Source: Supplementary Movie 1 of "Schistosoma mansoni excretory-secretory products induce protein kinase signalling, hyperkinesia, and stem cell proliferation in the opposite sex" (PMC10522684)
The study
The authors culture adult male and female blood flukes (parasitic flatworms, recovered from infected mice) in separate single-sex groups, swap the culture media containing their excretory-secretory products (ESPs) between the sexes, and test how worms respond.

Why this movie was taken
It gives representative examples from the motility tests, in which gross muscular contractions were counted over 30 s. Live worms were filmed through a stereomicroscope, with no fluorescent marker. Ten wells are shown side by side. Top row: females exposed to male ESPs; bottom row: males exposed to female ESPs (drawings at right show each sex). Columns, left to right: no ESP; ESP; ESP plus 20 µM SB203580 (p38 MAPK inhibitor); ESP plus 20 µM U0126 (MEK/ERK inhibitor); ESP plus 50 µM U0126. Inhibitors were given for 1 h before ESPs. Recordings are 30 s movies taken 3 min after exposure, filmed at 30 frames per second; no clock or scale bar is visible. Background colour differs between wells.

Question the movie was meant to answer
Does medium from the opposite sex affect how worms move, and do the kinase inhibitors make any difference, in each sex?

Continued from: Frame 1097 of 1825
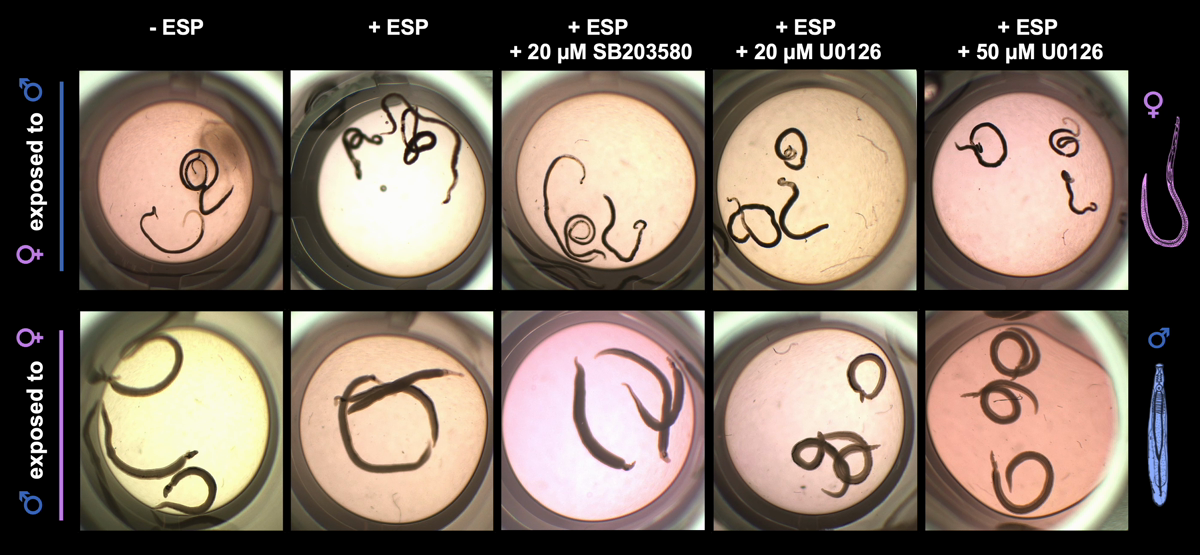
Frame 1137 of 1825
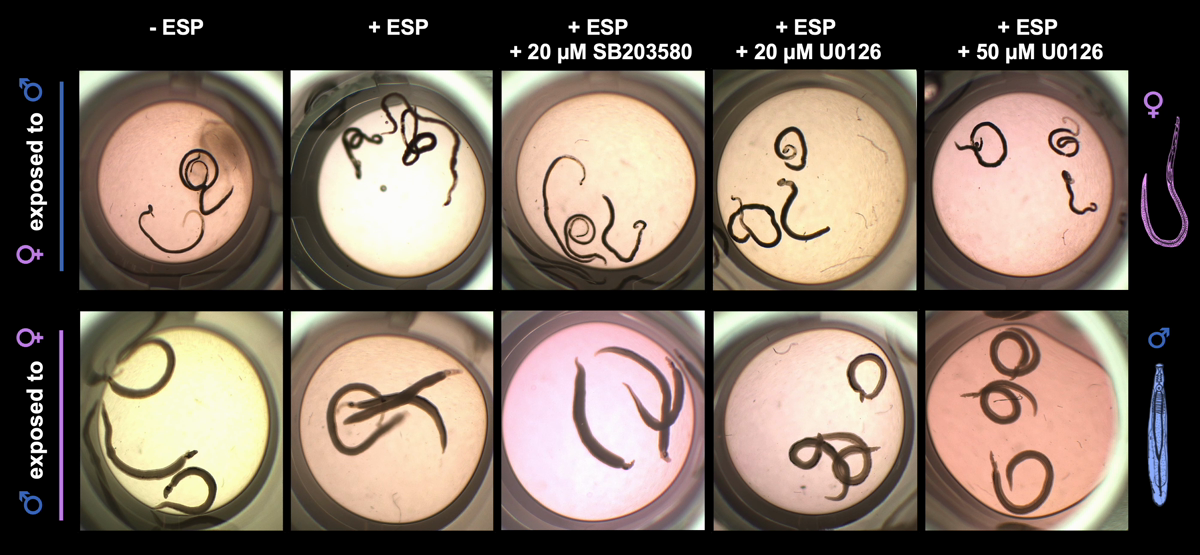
The ESP-exposed male's trunk contractions now look rhythmic, with a similar cycle length to before. His wide loop snaps shut within about seven frames, holds briefly, reopens over roughly 14 to 20 frames and is closing again at the end, with the tail blurred by its speed. Successive closures lie some 33 frames apart, close to the 36-frame cycles seen previously. Repeated bursts from motor neurons probably drive longitudinal muscle in each fast closure, while relaxation and circular squeezing reopen the body more slowly. His thin anterior end reaches out beneath his neighbours when the loop is tight and draws back as it opens, so head and trunk movements are linked here, less independent than I suggested earlier.

The neighbours hardly bend their trunks, although one pulls its head inside the loop, so the rhythm belongs to one male rather than the group.

A male without ESP goes on tightening his arc toward a ring, slowly and smoothly, which contrasts with these snaps. At 20 µM U0126, females loosen their hooked ends slightly and a male straightens his curled tail. Males with SB203580 or 50 µM U0126 change little.

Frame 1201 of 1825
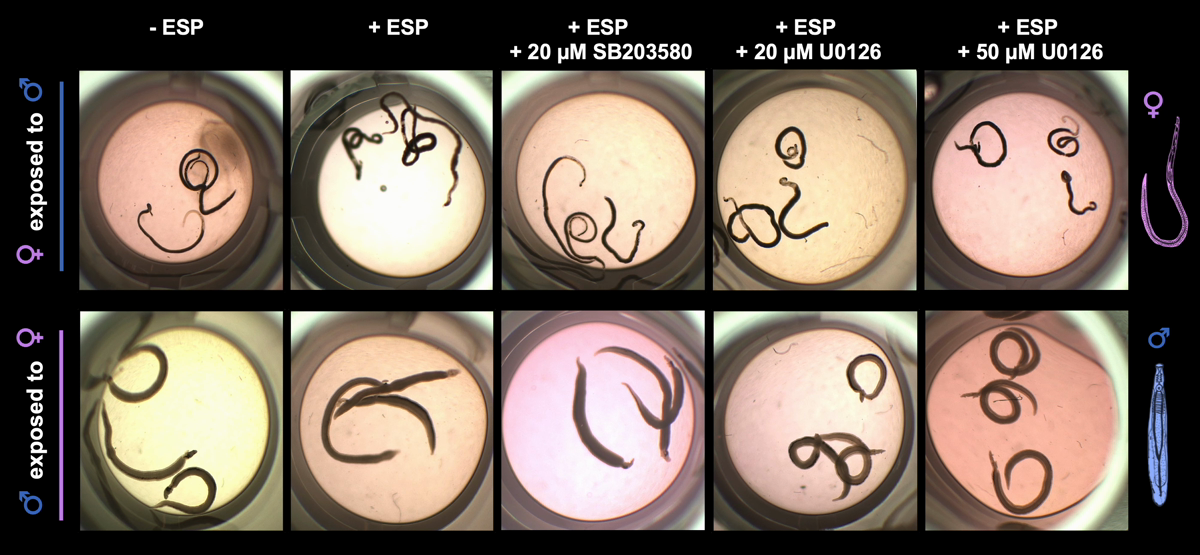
The ESP-exposed male goes on cycling his trunk, but the cycle is becoming less regular. After completing the closure under way, he opens only partly and shuts again about 24 frames later, sooner than the 32 to 36 frames seen before. He then reopens in stages over roughly 36 frames and is still wide open when another closure would be due. Motor-neuron bursts may be losing their regular spacing or weakening, though so few cycles can't establish that. His thin anterior end reaches out beneath his neighbours at closure and withdraws as the loop opens, which strengthens the link between head and trunk movement.

The neighbours mostly slide and extend slightly, without matching his rhythm, so this worm contributes most of the well's vigorous activity. Female ESP raising male motor drive remains plausible but rests on uneven individuals.

A male without ESP continues to curl slowly into a tighter ring; other males change little. At 20 µM U0126 a female tightens her S-shaped bend, while females at 50 µM hold their trunk shapes and move only their ends. The ESP-only females keep flexing slightly.

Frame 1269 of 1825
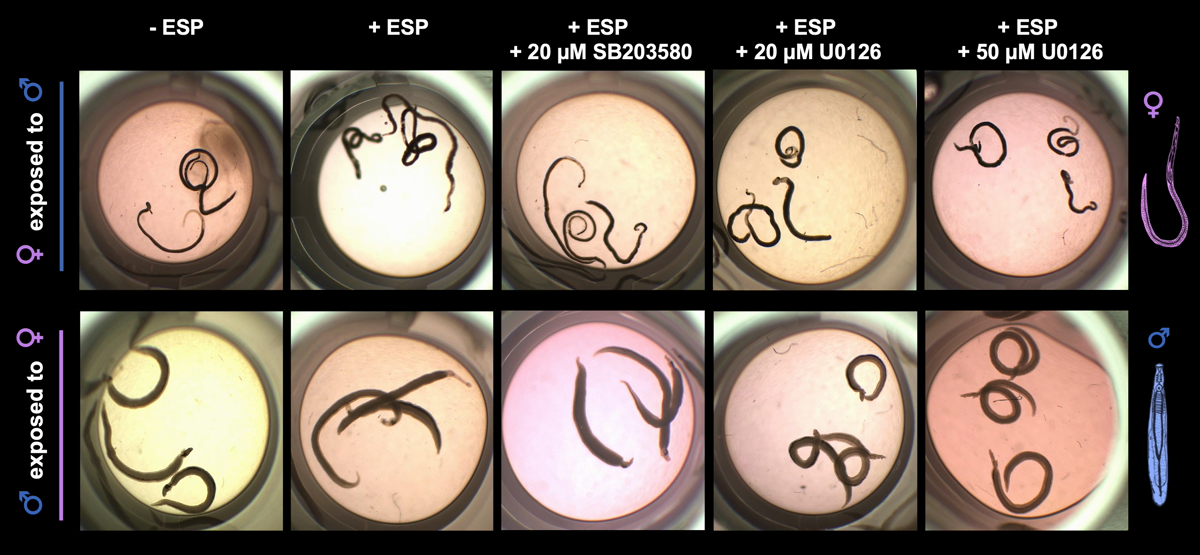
The ESP-exposed male's trunk rhythm hasn't stopped. The overdue closure comes within the first 11 frames as his wide arc folds into a loop. He then relaxes only partly and tightens into a smaller ring about 23 frames later, before unrolling over roughly 34 frames into a broad arc with a hooked tail. My suggestion that motor-neuron bursts were weakening now looks doubtful; their timing is irregular, and the second probably arrived before longitudinal muscle had fully relaxed. The slow unrolling again fits relaxation with circular muscle re-lengthening the body.

His thin anterior end stays extended into the loop during early reopening and curls back beneath his neighbours only as the trunk opens wide. Head and trunk are therefore linked, but not strictly in phase. The neighbours hold their trunk shapes, so one worm still dominates this well.

A male without ESP shifts his ring slightly, and other males barely change. With SB203580 a female swings her free end well to one side, the largest bend in that well so far, and at 20 µM U0126 one straightens her lower body. The ESP-only female at the well edge draws her trunk inward, while females at 50 µM hold still apart from their ends.

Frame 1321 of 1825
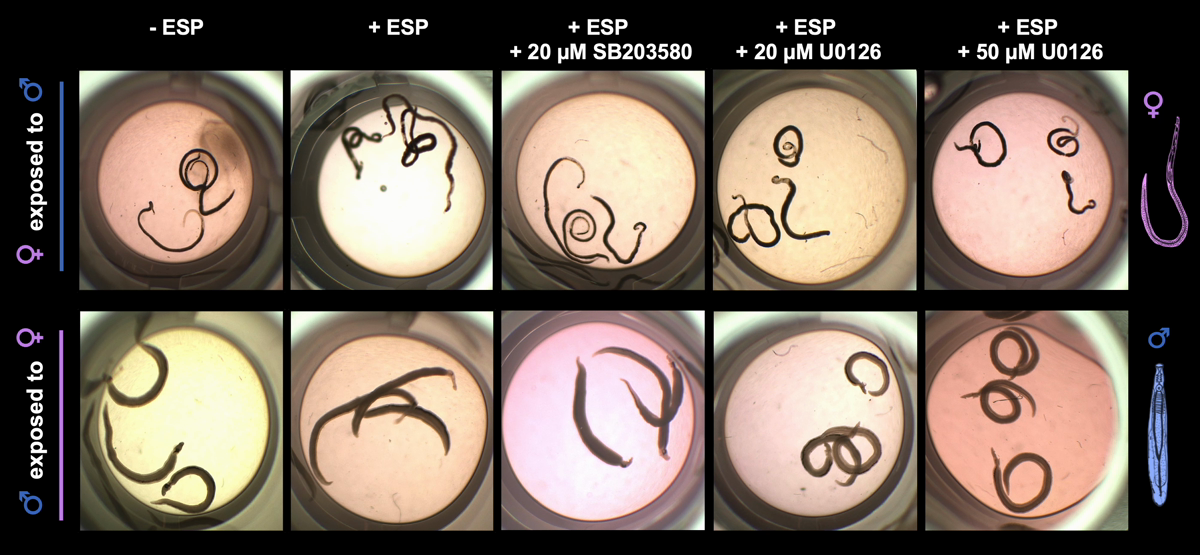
The ESP-exposed male contracts again, but this bend is shallower. He holds his broad arc for the first 9 to 17 frames, coils his anterior trunk into a small loop while the tail blurs with speed, then draws his tail inward into a deep bow without closing a full ring. He reopens over the next 26 frames or so, ending longer and straighter than before. This bend follows the last tightening by roughly 52 frames, against 24 to 48 in the preceding cycles, so weaker or more widely spaced motor-neuron bursts are possible again but not established. His thin anterior end reaches out during the bow and withdraws as the trunk opens, as in most earlier cycles.

At 20 µM U0126, all the males jump within four frames to the exact postures of the opening image, the well's brightness changes at the same moment, and nothing there moves afterwards. Their clip has ended on a still, so neither the jump nor the stillness reports muscle. One female at that dose first extends her bend fully, then begins to recurl; a female with SB203580 swings her free end partly back. Males elsewhere make small adjustments.

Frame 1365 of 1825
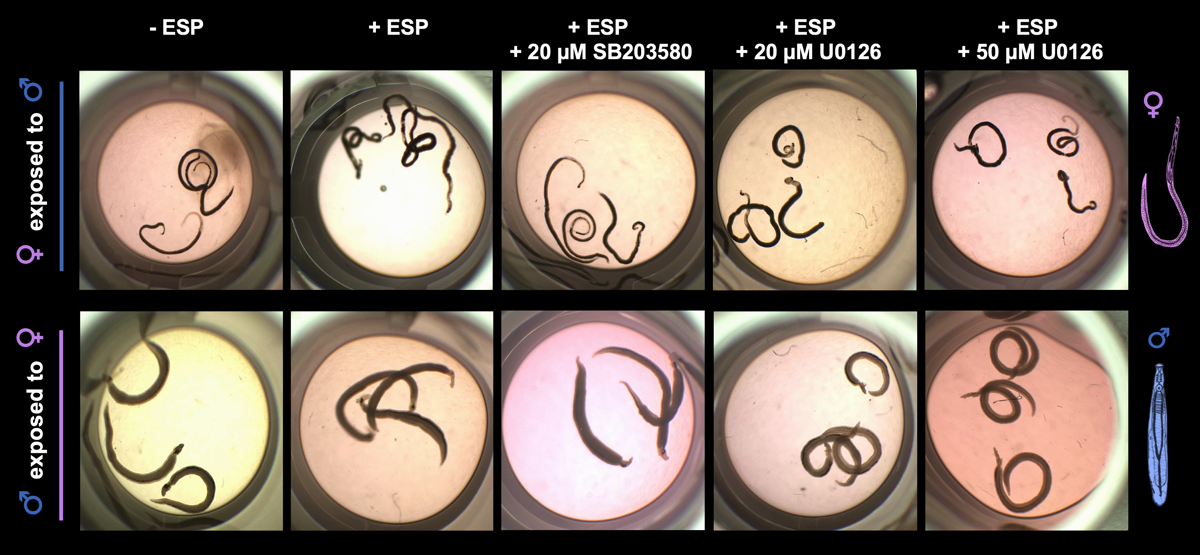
The ESP-exposed male fires another full-strength trunk contraction after an unusually long extension, so his drive is slowing in rhythm rather than weakening in force. Over the first 15 frames or so, his tail unhooks toward the well edge and his trunk becomes long and nearly straight, probably as longitudinal muscle relaxes and circular muscle squeezes. He holds this stretch for about 20 frames, while his anterior end reaches forward along the neighbour and its pale tip bends repeatedly. Then, within seven frames, the trunk folds into a tight hook, with head and tail both drawn in. Such speed suggests near-synchronous motor-neuron firing along the body. The shallow bend in my last note was therefore probably normal variation, not fading drive.

His neighbours keep their arched trunks, so the activity remains individual.

One female at 20 µM U0126 curves her lower end upward. The females without ESP jump back to their opening postures as their well's brightness changes, so their clip has ended and the apparent bend is not contraction; the 20 µM U0126 males are likewise a still. ESP-only females flex slightly, and males still being recorded elsewhere barely change.

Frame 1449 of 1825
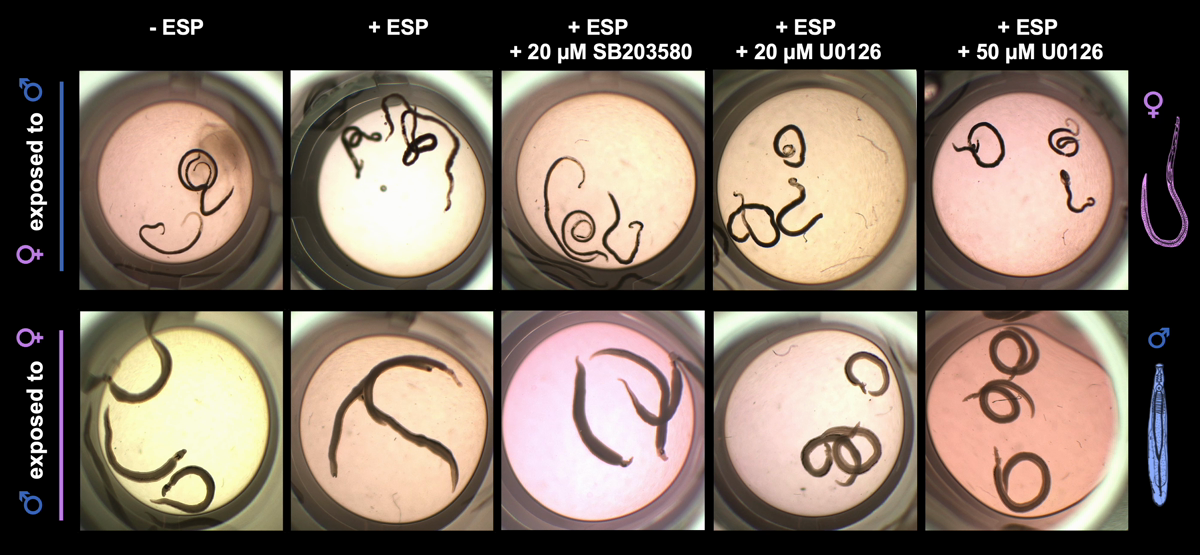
The ESP-exposed male fires a second trunk contraction soon after the last, then makes a long, slow extension. He relaxes only partly before the trunk closes into a ring about 24 frames after the previous fold, so rhythm and drive recover together; the slowing I described was a pause between bursts. Reopening takes over 50 frames. The tail unhooks and straightens first, while the anterior end stays curled, then uncurls last and reaches along the thick male that now forms an arch. Relaxation of longitudinal muscle probably begins posteriorly, with circular muscle re-lengthening the body. Head reach therefore isn't tied to closure, as some earlier cycles suggested.

The slender male, arched earlier, also lengthens steadily and thins, with slight bulges along its trunk. Circular muscle is probably squeezing unevenly, perhaps as a weak peristaltic wave, and it is more active than before.

With SB203580, a male's thin end reaches outward modestly. Females with SB203580 or 20 µM U0126 reshape their ends slightly, and the ESP-only female at the well edge bows her trunk outward again. Males without ESP and at 50 µM U0126 barely change; the two ended clips report nothing.

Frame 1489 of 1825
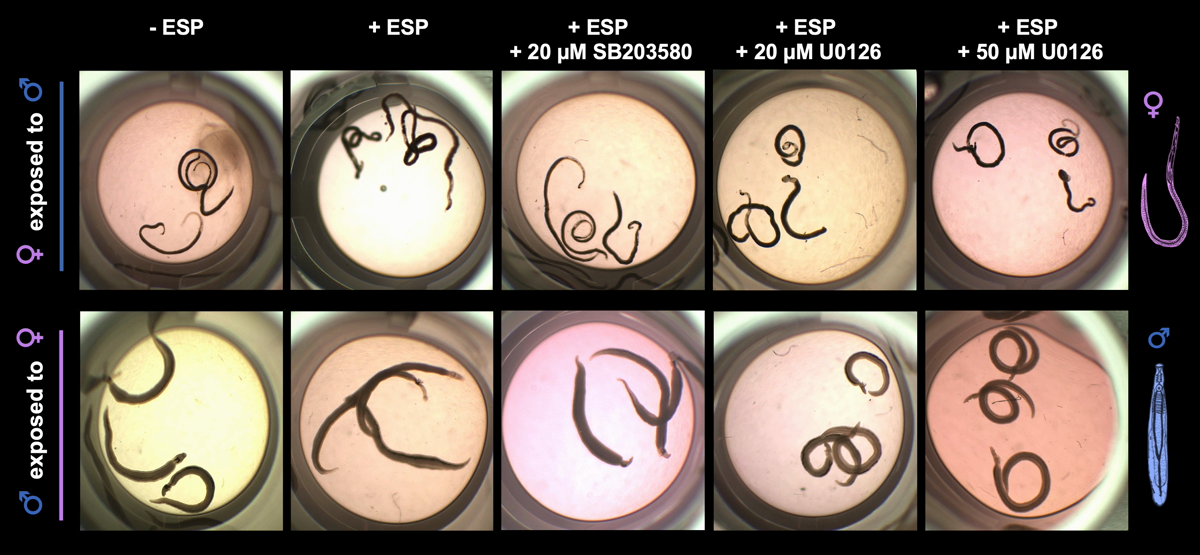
The ESP-exposed males pause their whole-trunk contractions but keep bending their ends, so motor drive is now local rather than body-wide. The male that had been cycling stays long, and only his tail curls into a hook, mostly within the first 20 frames, probably as longitudinal muscle shortens along one side of the tail. At about the same time a pale anterior end, probably his although the bodies overlap, peels away from the neighbour that now forms an arch and bends inward. A small projection at its base is probably the stalked ventral sucker, but it isn't visibly gripping anything. No full closure has come for roughly 100 frames, longer than earlier gaps, which fits bursts separated by pauses.

The slender male that was lengthening before swings his tail steadily outward and straightens its bend, so his trunk remains active too.

At 20 µM U0126, one female uncurls her hooked end and opens her S-shaped bend. ESP-only females make small adjustments, and males without ESP, with SB203580 or at 50 µM U0126 barely change.

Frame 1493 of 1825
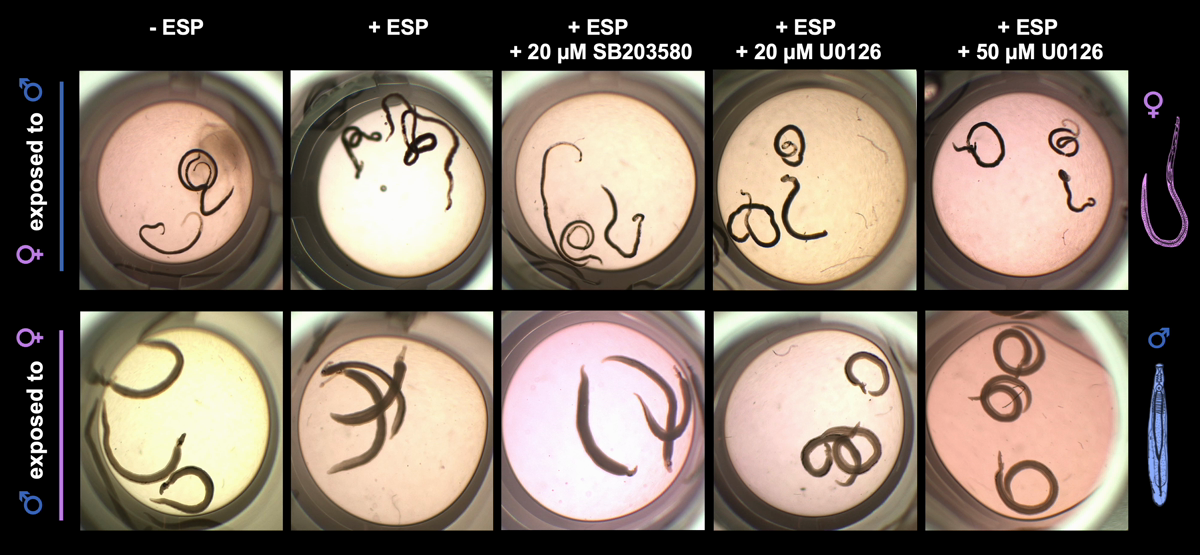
The worms can't have made this change by muscle work, so I read it as the end of several recordings rather than contraction. Within about three frames all three ESP-exposed males go from long, overlapping bodies to separate, thicker, shallow arcs with their heads elsewhere. The cycling male's fastest closures took about four to eight frames and involved one worm, whereas here the whole group is rearranged with no intermediate bending. Males without ESP, with SB203580 and at 50 µM U0126, and females with SB203580, change posture and brightness at the same moment, and no shared signal could link separate wells.

All of these worms return to their postures in the opening image. The 20 µM U0126 males and the females without ESP made the same jump earlier and have not moved since, so these clips have probably also ended on a still. Only the females with ESP alone and with either dose of U0126 are still being recorded, and they barely move in these few frames. The evidence for stronger motor drive in ESP-exposed males stands, but gains nothing here.

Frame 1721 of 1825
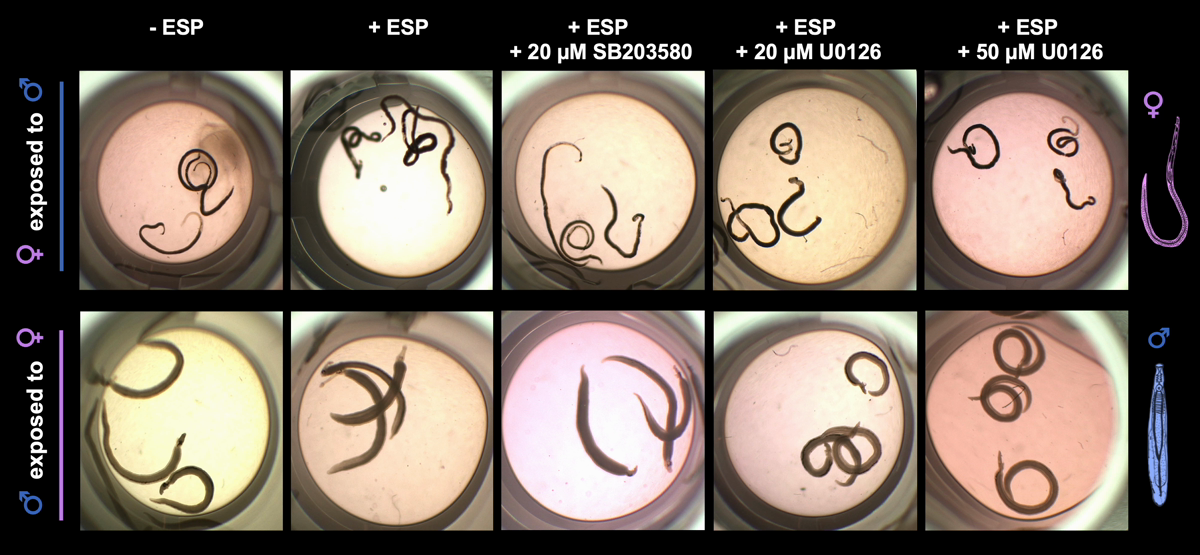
The females given 20 µM U0126 are the most active worms still recorded, so partial inhibition of the ERK pathway, if achieved, leaves their neuromuscular system able to cycle. One first lengthens and straightens her lower body, then shortens into a deeper S and finally curls that end upward, probably as longitudinal muscle takes over from circular squeezing. A second female repeatedly recoils the thin, pale end inside her loop, probably her anterior, while the darker trunk moves less, much like the local head probing seen in males. At 50 µM, the females drift as a group and move their ends, but their trunks largely keep their shapes. With male ESP alone, the female along the well edge slowly flexes her trunk while the other loops change little.

All the males, and the females without ESP or with SB203580, hold exactly the same postures throughout, including ESP-exposed males that moved clearly when these postures first appeared. Their clips have ended on a still, so this stillness says nothing about motor drive or inhibition.

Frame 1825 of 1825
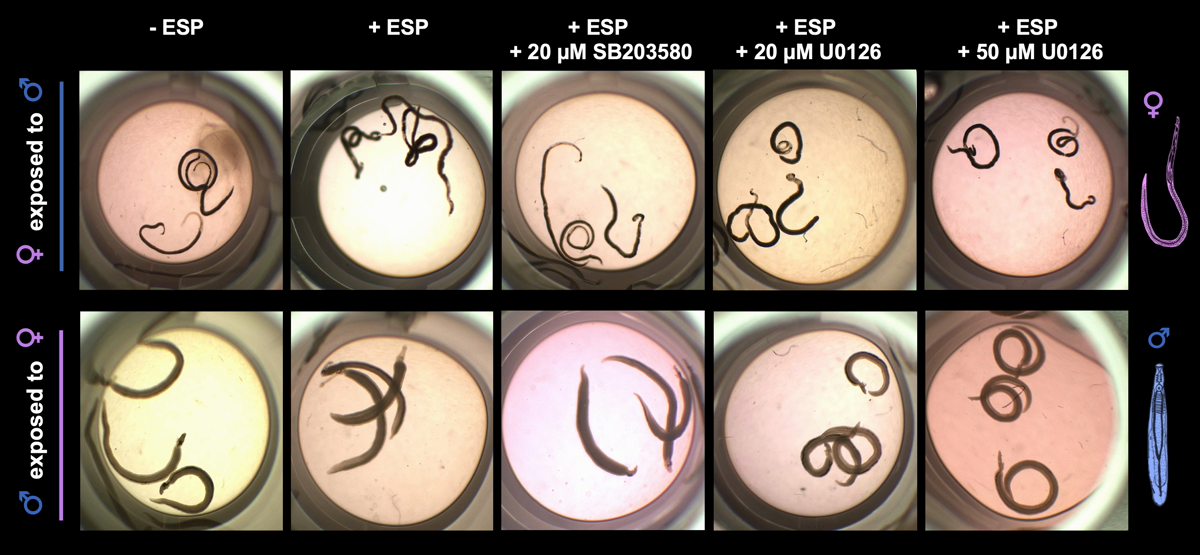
The females given 20 µM U0126 keep moving to the end, mostly in their thin, pale ends, probably the anterior. One swings this end across her loop and partly back while her dark trunk holds its shape. A second keeps recoiling hers into a small coil. A third straightens her lower end by mid-interval and then curls it up again, probably as longitudinal muscle relaxes and re-shortens on one side. At 50 µM females barely change, and with ESP alone one shifts her trunk slightly.

Across the movie, female ESP goes with vigorous, repeated trunk contraction in males, though one worm supplies most of it. Males with SB203580 or 50 µM U0126 move less even than males without ESP. That is consistent with p38 and ERK signalling supporting the response, but equally with direct suppression of basal movement or toxicity, since no inhibitor-only wells are shown. With male ESP, females reshape their bodies by roughly twice as much per unit time as those without, at small amplitude and mainly in one worm; neither inhibitor removes this, and females at 20 µM U0126 move most. These few worms illustrate the effect; the contraction counts must test it.

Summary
Adult schistosomes move by bending and lengthening a soft body: longitudinal muscle shortens it and circular muscle lengthens it, as described in larvae (PMC3894222). Female products appear to raise this motor drive in males. ESP-exposed males probed with their heads and swung their tails from frame 193, and bent whole trunks by frame 501. Between about frames 1025 and 1450 one male folded and reopened repeatedly. His first closures came 32–36 frames apart and later ones 24–76, each taking about four to eight frames (roughly 0.07–0.27 s, as the playback rate is uncertain). Males without ESP bent in slower bouts: strongly at frames 193–413, when they nearly matched ESP males, and again as slow ring opening and tightening. Males with SB203580 stayed nearly still; those at 20 µM U0126 reshaped their loops; those at 50 µM stayed curled, though one ring loosened slowly from frame 785. Females made small movements: least without ESP, more with ESP, most at 20 µM U0126. Clips ended on their opening image at frame 1293 (20 µM U0126 males), 1325 (females without ESP) and 1493 (other males, SB203580 females), so later stillness there is not biological.

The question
The movie answers partly. In males, female ESP goes with stronger movement, clearest after about frame 400 (compare frames 501, 1097 and 1365). Up to frame 1289, the body area displaced every 32 frames averaged about 29% with ESP and 13% without, but 9% with 20 µM U0126 and only 3–4% with SB203580 or 50 µM U0126. The inhibited males thus moved less than males without ESP, so the drugs may suppress basal movement as well as, or instead of, an ESP response. In females the same measure was about 3% without ESP and 8% with it, a consistent but small-amplitude difference supplied mainly by one worm. It was 10% with SB203580, 24% at 20 µM U0126 and 8% at 50 µM, so neither inhibitor lowers female movement to the no-ESP level. The movie cannot settle the cause: each well holds only a few worms, one male supplies much of the activity, clip lengths differ, and no inhibitor-only wells separate a blocked ESP response from general suppression or toxicity.

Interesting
First, one ESP-exposed male contracted in a fast, irregular rhythm (frames 1025–1450), closing faster than he reopened. Female products might recruit a central pattern generator. The repetition is clear, but its link to ESP is uncertain in one worm. Tracking body curvature in many isolated males before and after ESP, with serotonin-receptor blockers, would test this.

Second, the sexes differed in how they moved with 20 µM U0126: males were quieter than males without ESP, whereas females were the most active of all female wells. ERK signalling may shape movement differently in the two sexes, or these females may simply have been livelier. Confidence is low. In other work MEK inhibition raised the motility of worm pairs but lowered that of single females over 72 h (PMC4055629). U0126 with and without ESP in both sexes, with phospho-ERK blots, would test this.

Third, males at 50 µM U0126 stayed coiled throughout, and one only slowly loosened and re-tightened its ring. The drug may limit switching between contraction and relaxation rather than paralyse muscle. Confidence is low, since males without ESP also curl. Inhibitor-only wells, washout and serotonin stimulation would help.

